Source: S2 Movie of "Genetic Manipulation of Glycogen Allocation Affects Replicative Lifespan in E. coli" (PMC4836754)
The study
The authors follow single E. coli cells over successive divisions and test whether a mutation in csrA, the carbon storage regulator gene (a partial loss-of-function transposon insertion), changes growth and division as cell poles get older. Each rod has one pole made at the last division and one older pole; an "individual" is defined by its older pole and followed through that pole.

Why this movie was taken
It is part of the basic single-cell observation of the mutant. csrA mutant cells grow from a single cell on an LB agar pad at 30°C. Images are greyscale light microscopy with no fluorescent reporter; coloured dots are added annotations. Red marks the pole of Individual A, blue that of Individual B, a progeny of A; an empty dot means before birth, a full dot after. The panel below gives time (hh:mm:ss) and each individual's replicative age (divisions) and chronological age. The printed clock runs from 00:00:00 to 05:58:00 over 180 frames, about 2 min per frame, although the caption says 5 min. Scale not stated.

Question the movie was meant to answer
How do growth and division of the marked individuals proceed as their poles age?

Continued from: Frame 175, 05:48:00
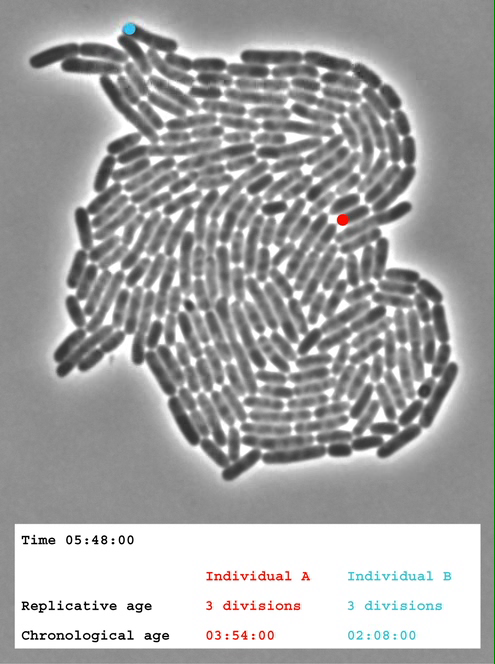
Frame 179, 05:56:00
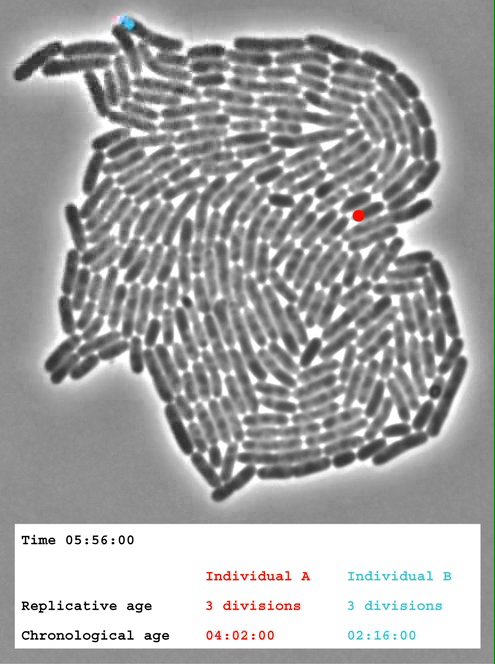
Individual A remains arrested 136 minutes after its third division. It gains no measurable length and shows no waist outside the dot, while the rod pressed against it now resolves into a pale inner and a dark outer cell. A's surroundings therefore still support a full cycle. Its dense neighbour and a short dense inner cell also stay short, so arrest affects a few cells, although A's is the only marked pole among them.

B is 40 minutes into its fourth cycle, equal to its previous longest, and uncounted as divided. Its rod still lengthens by roughly 15% to about predivisional size, with a shallow waist near midcell, so septation is probably under way. This is at most mild lateness, not A's near-arrest at the same replicative age; image corruption around the dot blurs how deep the constriction is.

Near B, a straight file kinks sharply between two cells, probably buckling under growth pressure. Beside A, an upright rod leans outward as the facing file advances, narrowing the notch.

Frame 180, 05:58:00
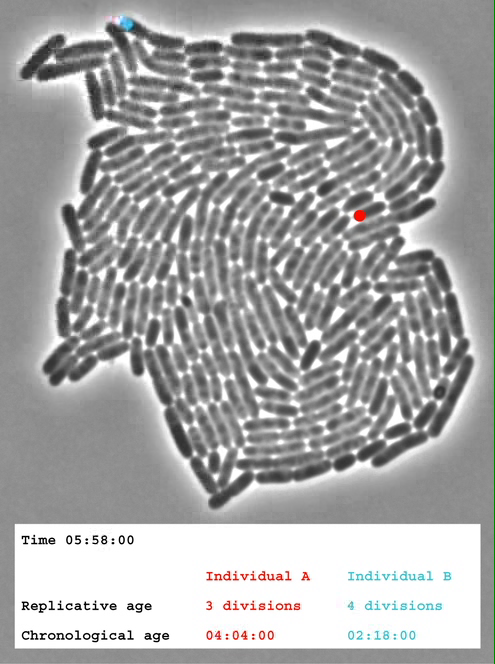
Individual B is counted as completing its fourth division at 05:58, 42 minutes after its third, so it passes the replicative age at which A stalled. The waist seen at 05:56 has narrowed only slightly in the image, so the moment of separation rests on the counter. B's cycles run 24, 40, 32 and 42 minutes: the last is the longest, but only by 2 minutes, and one such cycle does not establish ageing.

A remains arrested, short and intact beside its equally static neighbour. In the 138 minutes since the septation that gave birth to B, B has divided four times and A not once. B is also older now, at 138 minutes, than A was when it stalled, at 106, so neither age alone sets a fixed limit.

Elsewhere growth continues: a rod on the lower edge completes septation, its waist becoming a clear gap. The movie thus shows arrest within a vigorous colony, but not its cause; glycogen retention remains a guess, and without wild-type cells csrA's role cannot be judged here.

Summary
The *csrA* mutant rods lengthen, constrict near midcell and split, and each daughter keeps one older pole and gains a new one. Poles persist, so divisions since a pole's origin mark its age. The founder divided at about 00:30, building the pole that defines Individual A. A was born at the next division (01:54), divided at 02:24 and 02:56, then more slowly at 03:40, the septation that gave birth to B. After that A nearly stopped: for 138 minutes it gained less than about 10% in length and never divided, yet kept a smooth, intact outline. B divided at 04:04, 04:44, 05:16 and 05:58. The colony meanwhile grew from about 30 cells at 03:42 to roughly 300 or more, with rods touching A still elongating and dividing. Growth also buckled cell files and rotated A, burying its pole between neighbours. The arrest began while that pole faced open agar, so a limit within A is likelier than starvation or confinement.

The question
Partly answered. A completed three divisions in 106 minutes (cycles of 30, 32 and 44), then remained arrested. The frames at 03:42, 04:52, 05:24 and 05:58 show its count fixed at three while its relatives multiply. B took 24, 40, 32 and 42 minutes for its four cycles. Its length-doubling time stayed at about 32–36 minutes throughout, so its cycle times varied without clear slowing of growth; the short first cycle fits its larger size at birth. B passed A's replicative age at stalling, and by 05:58 also its chronological age. Growth can therefore fail abruptly in an old-pole cell, but no fixed age sets that failure. Two marked individuals without wild-type cells cannot establish ageing or *csrA*'s role, and the movie does not identify the cause of arrest. The study's microfluidic movies support a pole effect: in the *csrA* channels examined, cells at the closed end stop one after another, filled with the glycogen marker GlgA-GFP in that reporter strain. In two wild-type channels, one closed-end cell stopped only after about 9 hours and the other was still growing near 15.

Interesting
1. Arrest recurs in the oldest traceable poles. The founder's two original poles end up in A's dense neighbour, which last divided at about 03:50, and in a dense cell at the far end, which last divided at about 02:50; both then stay short to the end. The sister of A's pole, built at the same septum, lies in a rod that last divided at about 04:06, lengthens slowly until about 05:10 and then nearly stops. I am confident of the first two lineages, less so of the third, which becomes buried. A few short dense inner cells have unknown poles. Glycogen staining, a *glgCA* deletion and aggregate or membrane-potential reporters would separate stored glycogen, damage and lost energy. Other dark rods divided, so density alone is a poor marker.

2. At 03:42 A was about a third shorter than B, and the waist was off-centre from its first appearance, so A received less cytoplasm at its last division. In other *E. coli*, old-pole glycogen displaces the nucleoid and division site as growth slows (PMC12706056); the same here is a guess. FtsZ and nucleoid labels, and sister lengths across many lineages, would test this.

3. A deep notch persisted beside A. Non-growing cells may locally distort colony expansion, but a concave flank existed by 03:42, so this is a guess. Comparing many colonies, or arresting single edge cells by laser, could test it.

